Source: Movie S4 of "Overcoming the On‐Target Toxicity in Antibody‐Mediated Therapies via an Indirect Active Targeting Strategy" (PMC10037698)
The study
The authors bind an antibody against the surface receptor CD47 to nanoparticles before delivery, and test how this affects its interaction with target tumour cells and with other cells that carry CD47. Each particle (PCM@NP) is a PLGA core coated with PEG-modified membrane taken from 4T1 mouse breast cancer cells; the antibody is held by CD47 in that coat.

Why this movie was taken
To watch the loaded particles meet living target cells under flow. CD47-positive 4T1 cells adhere in the cavity of a microfluidic chip and are exposed to flowing anti-CD47-PCM@NP, recorded in real time on a fluorescence microscope. Green is FITC on the antibody; red is DiD on the PCM@NP carrier; grey appears to be transmitted light. Single panel. No clock or scale bar is visible in the supplied frames, and frame interval and duration are not stated.

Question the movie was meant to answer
Where do the antibody and its carrier particle each go when they encounter 4T1 cells, and does their distribution change over time?

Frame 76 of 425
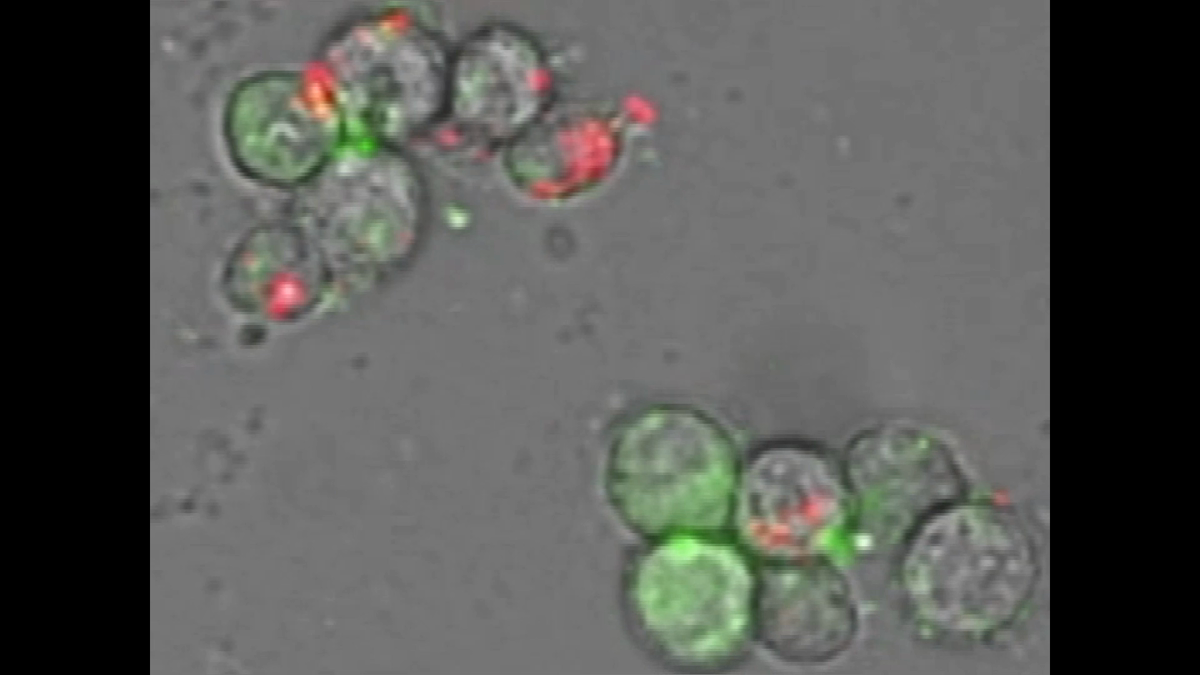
4T1 tumour cells carry CD47, a surface protein that restrains macrophages by engaging SIRPα. The particle's coat is 4T1 membrane bearing the same receptor, so the antibody is held by reversible, non-covalent binding and has two possible homes: CD47 on the particle or CD47 on the cell. At contact, the antibody could stay with its carrier, bridge the two membranes, or dissociate and rebind to the cell. The carrier might adhere through antibody bridges or adhesion proteins in its coat, and then be endocytosed. FITC and DiD let the experiment follow the two separately.

The rounded cells sit in two clusters and have already met the particles, so first contact is not captured here. The antibody and carrier are already distributed differently. FITC spreads over several cells, strongest on two neighbours in the lower cluster, with small spots at cell edges and bright accumulations where cells meet. DiD forms compact patches on only some cells, probably many particles together, since single ones are too small to resolve. The two overlap clearly at one contact in the upper cluster, perhaps where particles still carry antibody. Elsewhere, FITC without detectable DiD suggests antibody transfer, but unbound antibody or cell autofluorescence could contribute, and this projected view cannot separate surface from interior.

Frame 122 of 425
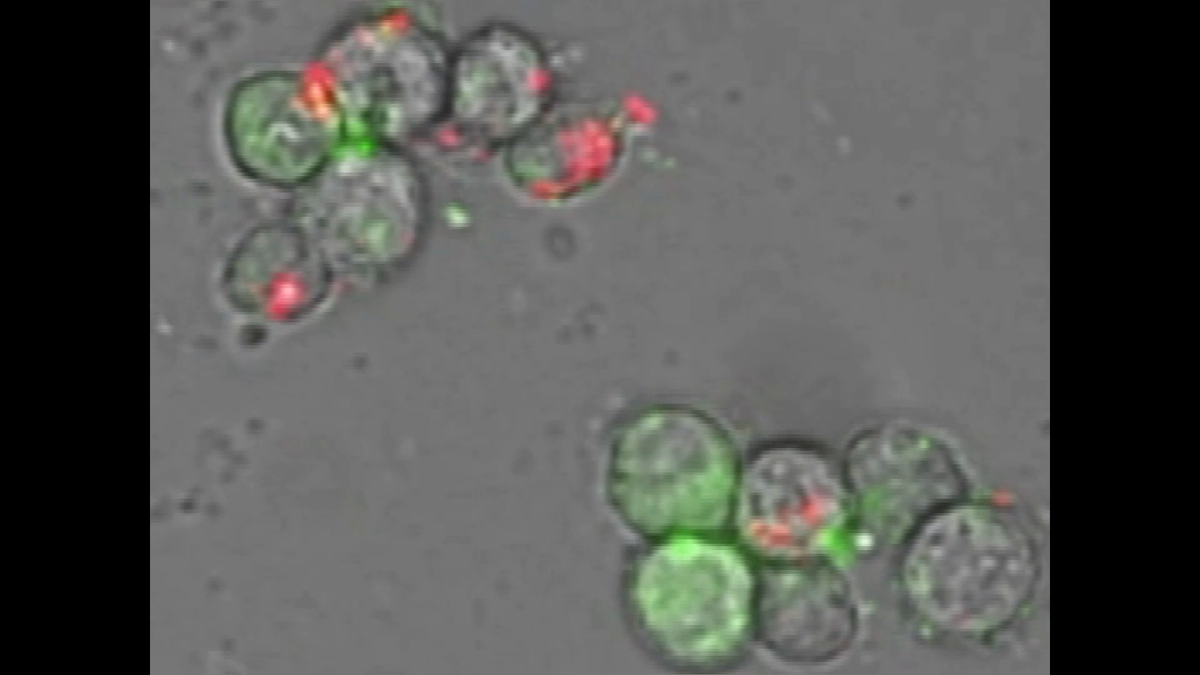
The 4T1 cells hold most of what they had already bound, while flow carries further material past with little visible capture. Small FITC-bright specks appear in the open fluid in single views and are gone by the next. They could be particles, clumps or antibody complexes, and most show no detectable DiD.

The large DiD patches keep their positions and approximate sizes on the same cells, so the carrier is firmly adhered there or already internalised; staying put under flow cannot distinguish the two. The antibody-rich contacts and the two strongly FITC-positive neighbours are also steady, so no progressive transfer from particle to cell is visible over this interval.

One cell of the upper cluster, the smaller one with a compact DiD patch, loses material twice. A FITC-bearing tuft at the edge it shares with its larger neighbour is gone early on, leaving at most a faint DiD fleck. Then, by the last view, a small DiD spot on the cell itself disappears and the FITC touching it falls by more than half, while the large DiD patch beside it remains. Antibody and carrier leaving together would fit a loosely held loaded clump sheared off by flow, rather than antibody parting from its particle, though a shift out of focus is possible.

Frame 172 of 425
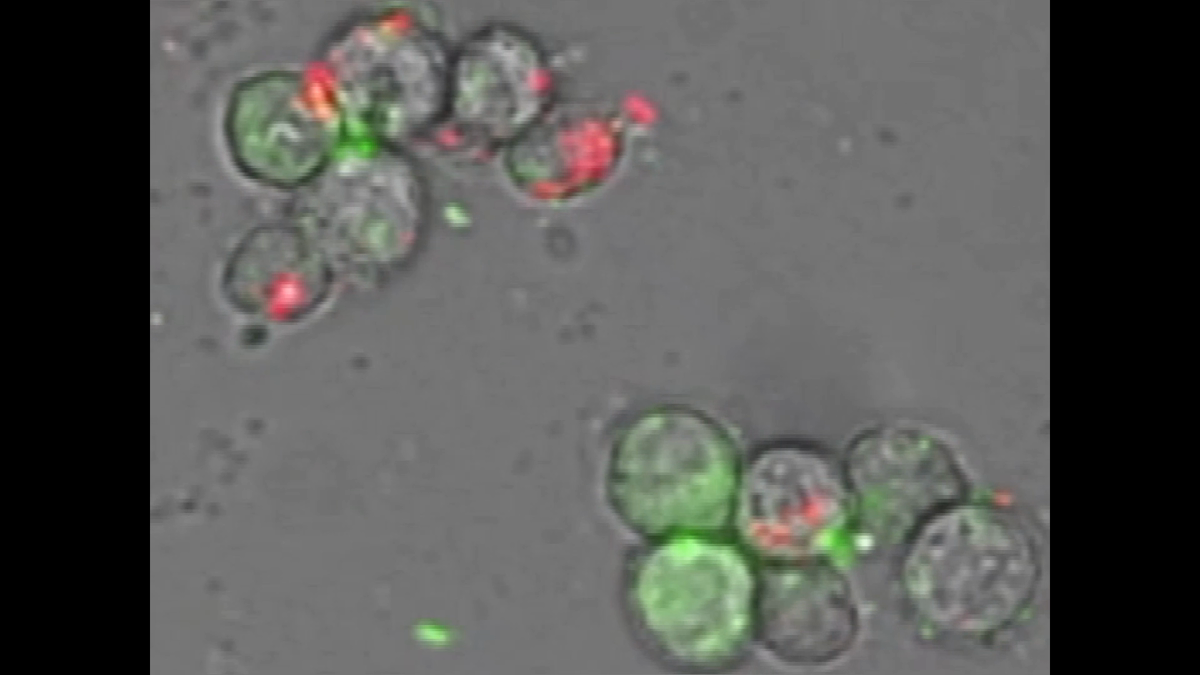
The 4T1 cells still capture nothing visibly new, although a fresh burst of antibody-bearing material reaches them late in the interval. The fluid is nearly clear at first. Then several faint FITC specks and short streaks appear together, followed by one bright, elongated body in open fluid, more than a cell's width from the lower cluster. Its length probably reflects motion during the exposure. It shows no clear DiD, so it could be an antibody clump without carrier, but if the two channels are recorded one after the other, a moving particle could lose its apparent overlap.

The DiD patches and the FITC-rich contacts keep their places. Where FITC and DiD overlap in the upper cluster, FITC has dimmed by about a sixth since the first view while DiD has held. Antibody leaving its carrier would do this, but the FITC just around the patch dims about as much instead of gaining, so a focus shift or bleaching explains it as well. Arrival near cells evidently does not guarantee capture: most passing material probably never touches a membrane, or touches too briefly to bind. One FITC-bright speck beside the upper cluster stays put without touching a cell, probably stuck to the chip, so not all retained FITC signal reflects binding to cell CD47.

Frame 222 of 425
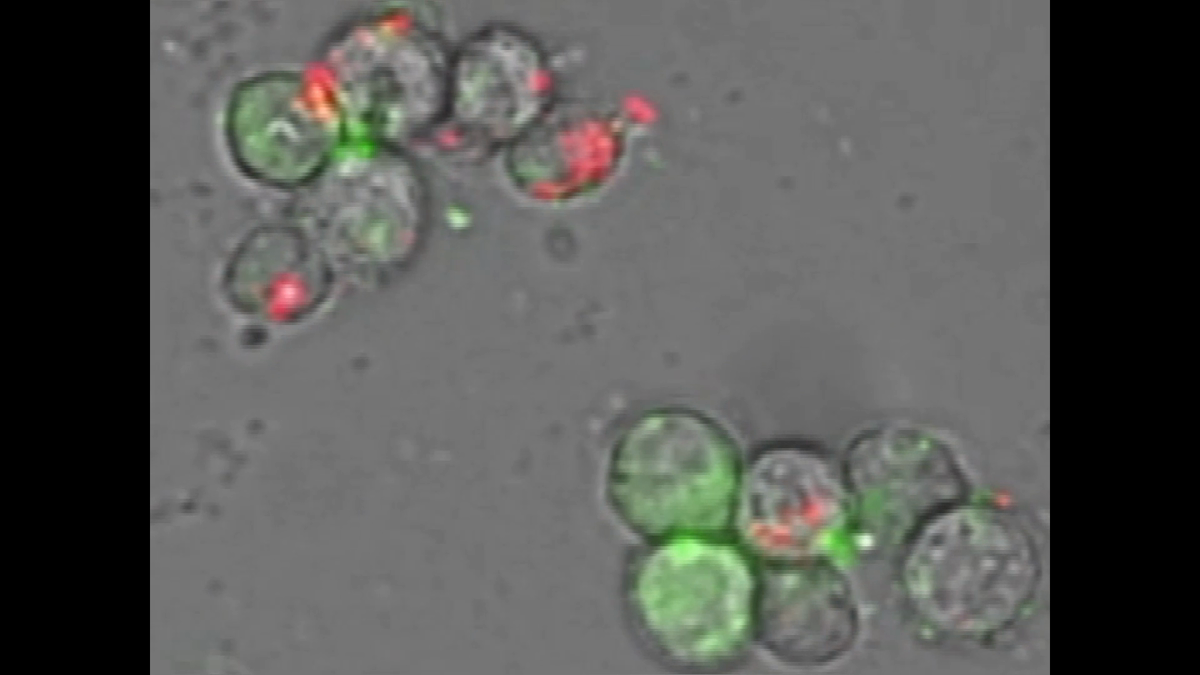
The 4T1 cells have settled into a steady distribution, with no lasting gain, loss or exchange of antibody or carrier. The burst of material was brief: the bright FITC body in open fluid is gone by the next view. After that only isolated specks appear, one about half a cell's width from the lower cluster and later one beside the upper cluster. In that later view a FITC spot also lies on the edge of the outermost cell of the lower cluster, where material may have touched the membrane. Each is gone by the next view, with no lasting deposit on a cell, so contact alone evidently need not become binding.

The contact in the upper cluster where FITC and DiD overlap is informative. If antibody were leaving the carrier there quickly, the FITC should fade from the patch or spread along neighbouring membrane, and neither is seen. Antibody gripping CD47 with both arms typically dissociates slowly, which could explain this stability, as could trapping between the cells or uptake. Any transfer that produced the FITC-rich, DiD-poor cells therefore probably happened earlier, or is too slow to detect over this unstated time.

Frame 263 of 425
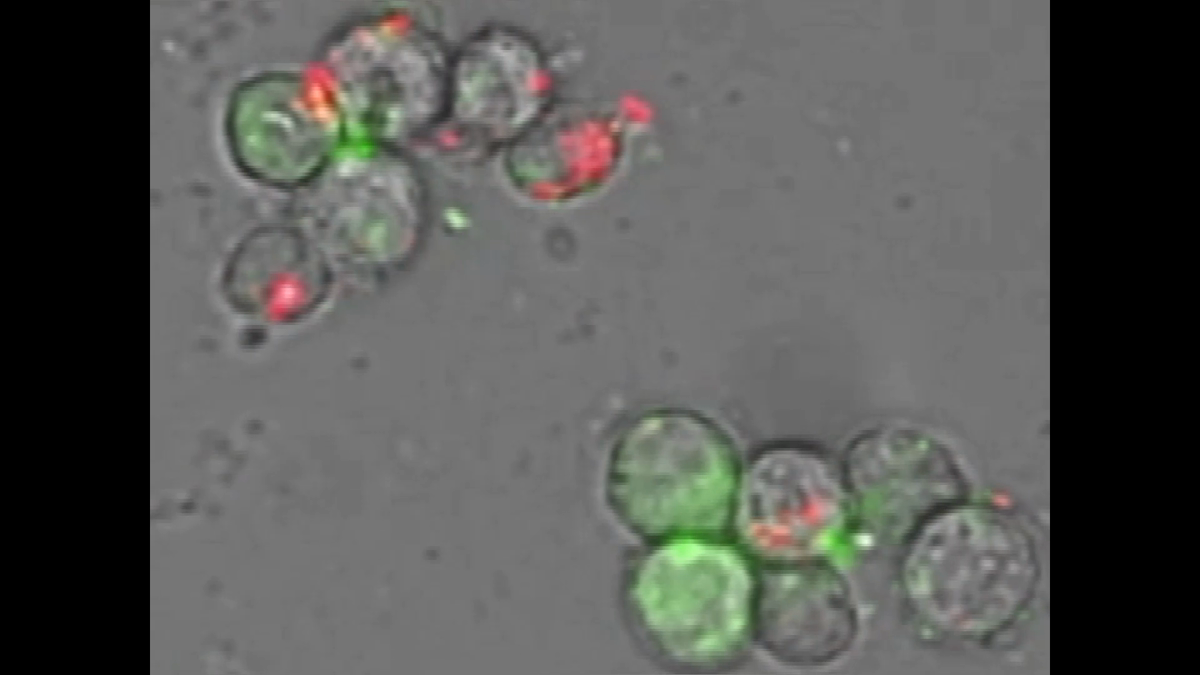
The 4T1 cells keep the antibody and carrier where they already were, while a few more FITC-bearing bodies pass without being captured. One faint speck appears just below the elongated, DiD-rich cell of the upper cluster and is gone by the next view. Soon after, short FITC streaks cross the open fluid, probably blurred by motion, and they show no clear DiD. None leaves a visible deposit on a cell.

That DiD-rich cell also shows that not all retained carrier has been internalised. One compact DiD clump lies beyond its outline and stays beside it despite the flow. Over this interval the clump edges toward the cell by about 3% of a cell's width, while most other DiD patches and the chip landmarks shift by less. Such slight play suggests a tether with some slack, perhaps antibody bridges or adhesion proteins in the coat, rather than a clump fixed rigidly to the chip, although the movement is near the limit of what can be measured. The DiD within the cell's outline could be on the surface or inside. Neither pool visibly spreads or moves inward, so continuing uptake is not evident here.

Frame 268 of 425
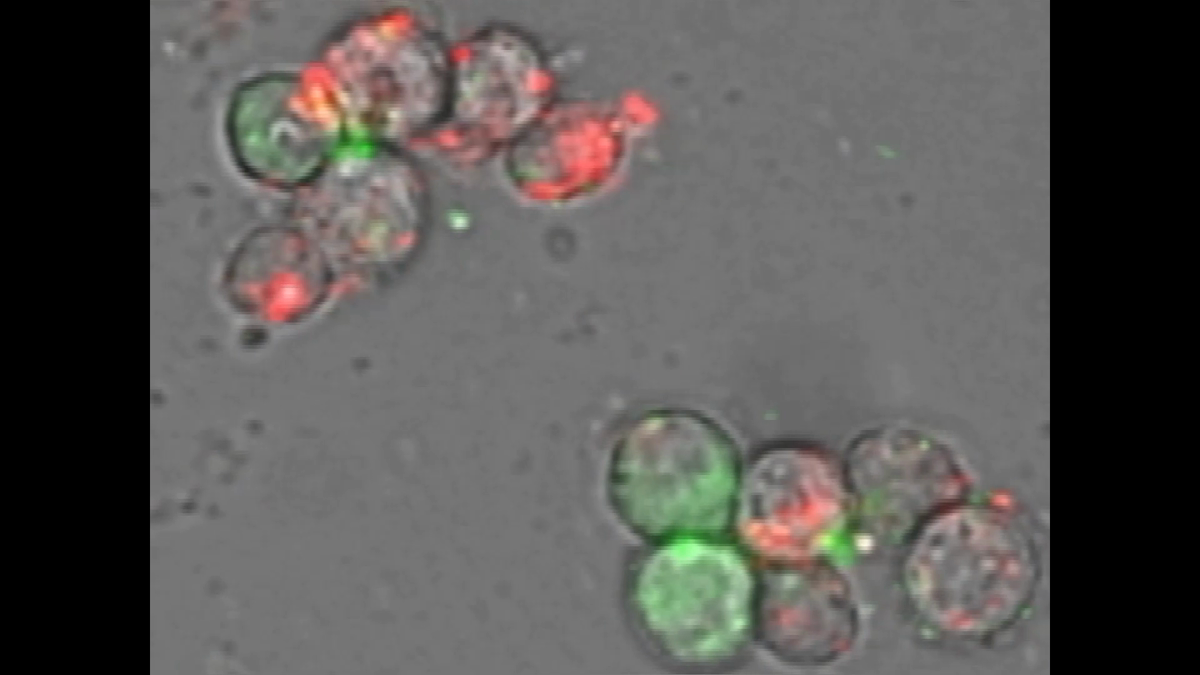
The carrier now registers on most 4T1 cells, but this probably isn't a sudden wave of binding. From one image to the next, fine DiD spots appear across cells in both clusters, and the established patches brighten and look broader in place. DiD also emerges on debris stuck to the chip away from the cells, while the open fluid shows no matching DiD arrivals. In the same step FITC falls everywhere, by a similar absolute amount on bright and dim cells, which a biological loss would hardly do. Both labels therefore seem to be recorded or displayed differently from here on, and comparisons across this point cannot measure binding. The cells barely shift, so nothing points to a long missing interval, though true accumulation during a gap remains possible.

If DiD sensitivity rose, many carriers were probably already bound or internalised below detection, and the earlier restriction of DiD to some cells was partly a detection limit.

The FITC-rich contacts stay put. The two strongly FITC-positive neighbours, and the FITC-positive cell at the edge of the upper cluster, still show little DiD inside their outlines. That strengthens the case that their FITC is separate from carrier, although transferred antibody, free antibody and autofluorescence remain indistinguishable.

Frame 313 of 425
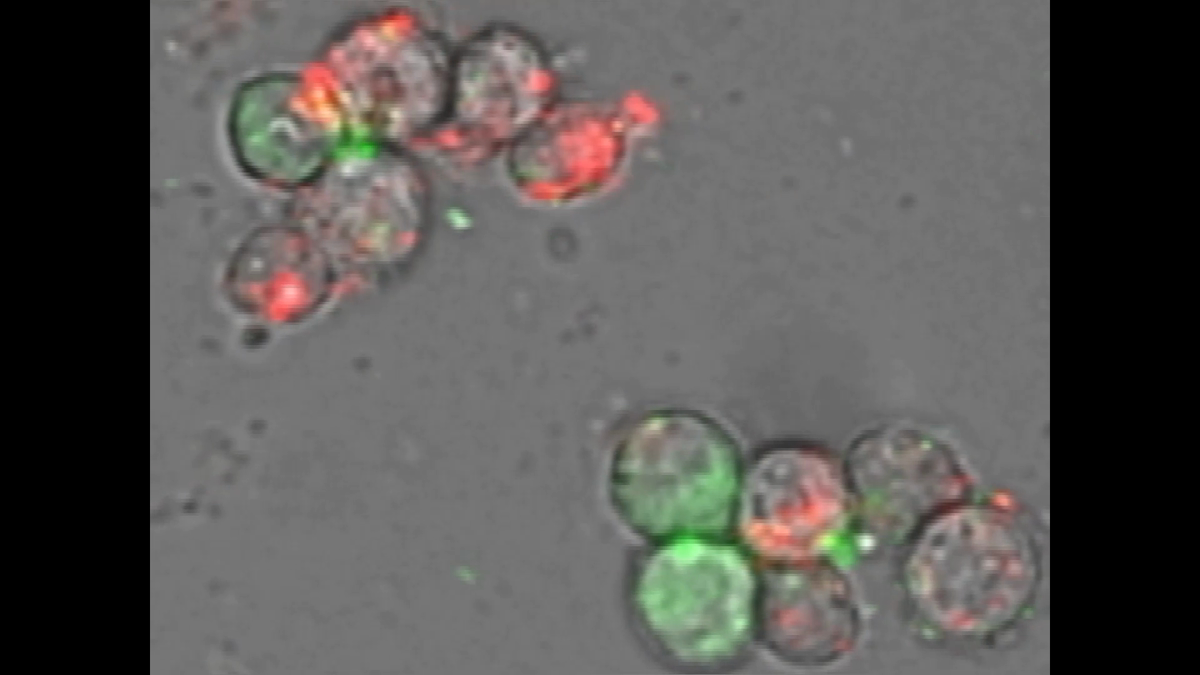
The 4T1 cells hold most of their carrier firmly, but some DiD-bearing material at their edges is mobile. One small clump sits where two adjoining cells at the outer rim of the upper cluster meet, appears next on the free edge of the smaller of the two, and is then gone. In the view after that, a larger DiD mass lies along the free edge of the bigger cell, and it too lasts only one view. The first could be one clump rolling or dragged along the membrane, breaking weak attachments until it detached. Equally, all of these could be separate bodies touching different cells in turn. Movement out of focus is possible, and no spreading DiD replaces them to suggest uptake.

Elsewhere DiD stays close to its new, higher level, which favours the change in recording over an ongoing wave of binding. The antibody-rich contacts and the two strongly FITC-positive neighbours are steady, so transfer remains undetected.

FITC bodies still pass uncaptured. One has a very faint DiD streak near its path, hinting that some "carrier-free" bodies may carry particles blurred by motion. The stuck FITC speck beside the upper cluster turns elongated in place, as if loosely tethered to the chip.

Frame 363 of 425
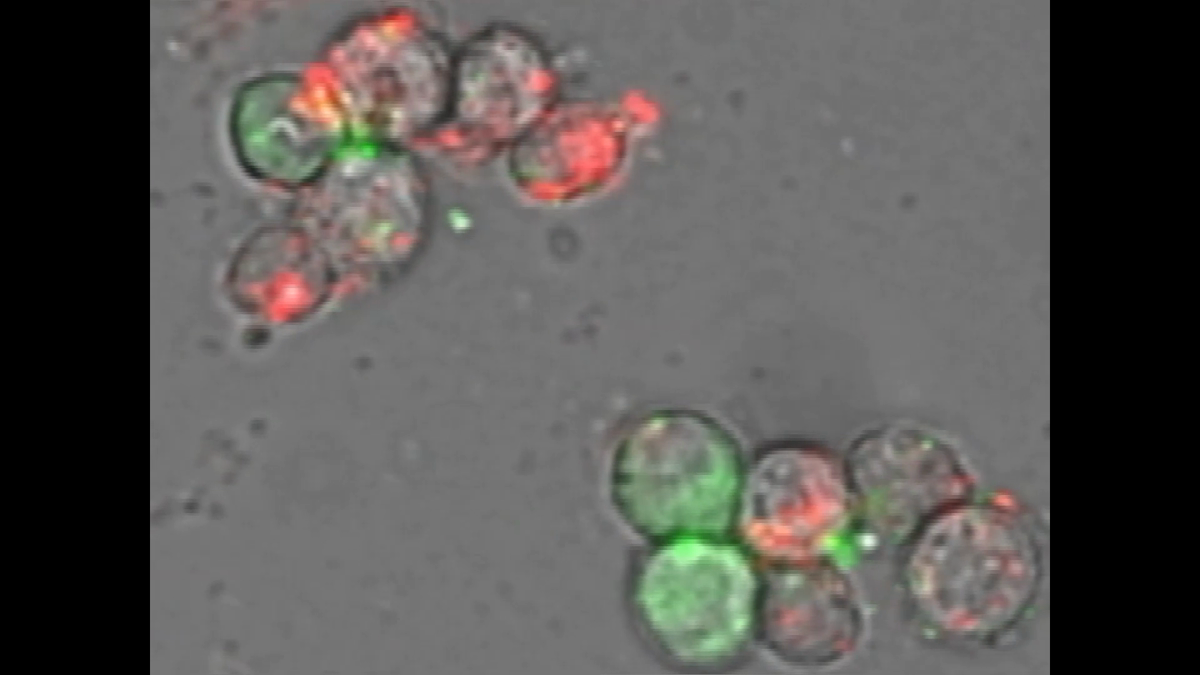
The 4T1 cells hold their carrier in place while two of them slowly gain FITC. The two strongly FITC-positive neighbours brighten by about 6 to 10% over this interval, across their whole bodies, while the brightest FITC contact and the open fluid hardly change. Antibody arriving gradually on these cells would do this, from passing free antibody or from particles, but so would slow leakage into damaged cells or a focus change. The signal fills their outlines without a clear rim, so their FITC alone does not prove transfer to surface CD47.

Flow continues past them. Short FITC streaks cross the open fluid, first near the upper cluster and later as a pair approaching the level of the lower cluster, but none leaves a visible deposit. The pair differ in length, which could mean they travel at different speeds: in laminar flow, material higher above the chip floor moves faster and is less likely to touch a cell.

The DiD patches keep their outlines and rise by a few percent at most on the carrier-rich cells, so no clear wave of uptake or release is under way. A small DiD spot does settle on a speck just outside the DiD-rich cell, stays for three successive views and is then gone, a capture that proves reversible or a brief passage through focus.

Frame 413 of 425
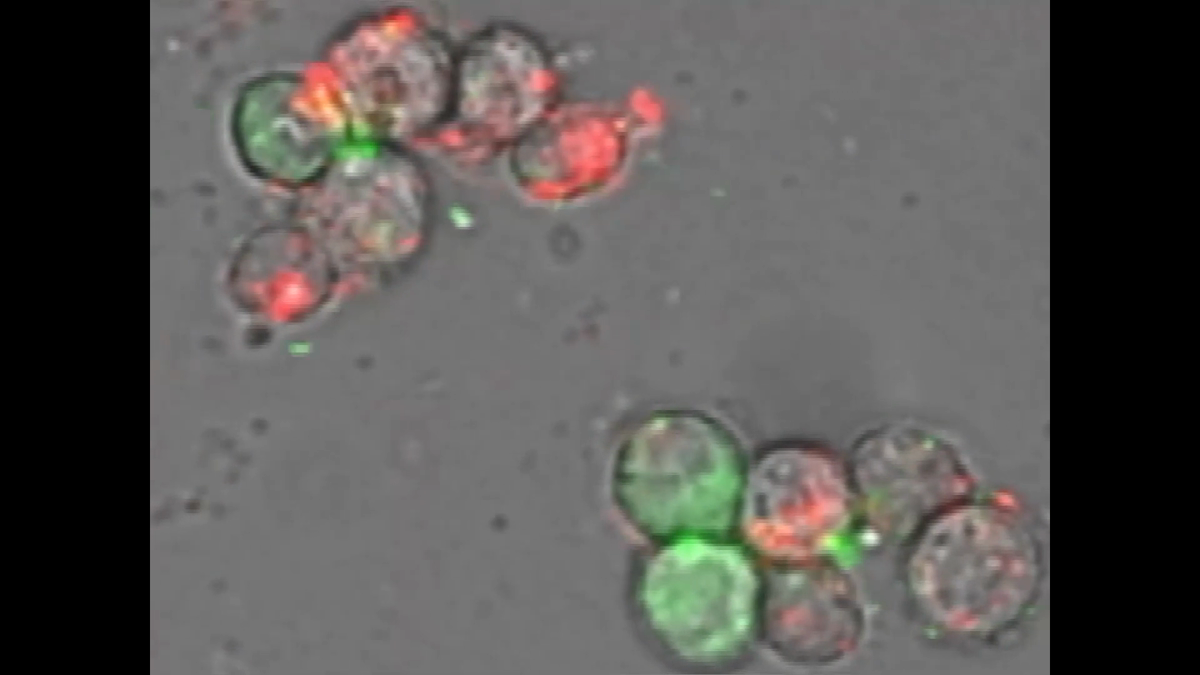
The 4T1 cells still keep their established antibody and carrier, but carrier is also reaching their edges without staying. DiD appears beside the upper of the two strongly FITC-positive neighbours and, in the same view, at the edge of the outermost cell of the lower cluster. Later a DiD mass as bright as the established patches lies just above the DiD-rich cell. All are gone by the next view, so carrier does arrive here, and these meetings probably end as glancing contact or passage above the cell. A fainter DiD signal along the lower edge of the upper FITC-positive cell comes and goes, and lies there now; whether it stays is unknown.

A large, bright FITC body appears at the field's margin and is gone by the next view. A short FITC streak now passes just below the small round cell, close enough to show how narrowly material can miss capture. The stuck speck swings aside by about a tenth of a cell's width for three views and then returns, supporting a loose tether to the chip.

The overlapping FITC–DiD contact is unchanged, so neither antibody transfer nor further uptake is evident there.

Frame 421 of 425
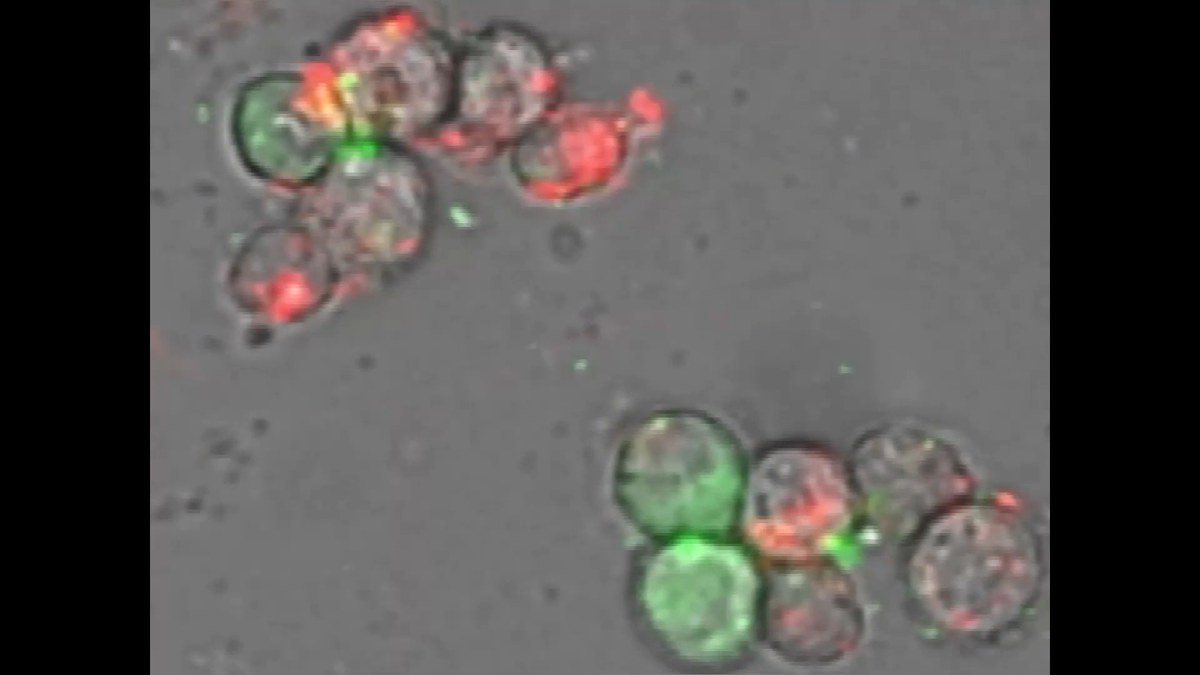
The 4T1 cells may be meeting new antibody-bearing material at the contact where FITC and DiD overlap. A compact FITC spot appears beside the DiD patch, at the edge of the larger cell. It could be a newly docked particle or antibody clump, or material passing above the cell. Only one view shows it, so capture is unproven, and its abrupt arrival does not look like antibody gradually leaving the neighbouring carrier.

The frames before it repeat one held image, so the motionless FITC streak below the small round cell was not captured. It is now gone, and other FITC specks lie in the open fluid. The faint DiD along the lower edge of the upper strongly FITC-positive cell has gone too, which favours a brief graze over stable binding.

Established antibody and carrier otherwise keep their places. The two signals remain partly separate, but this movie has not shown the separation forming, so transfer onto cell CD47 remains an inference.

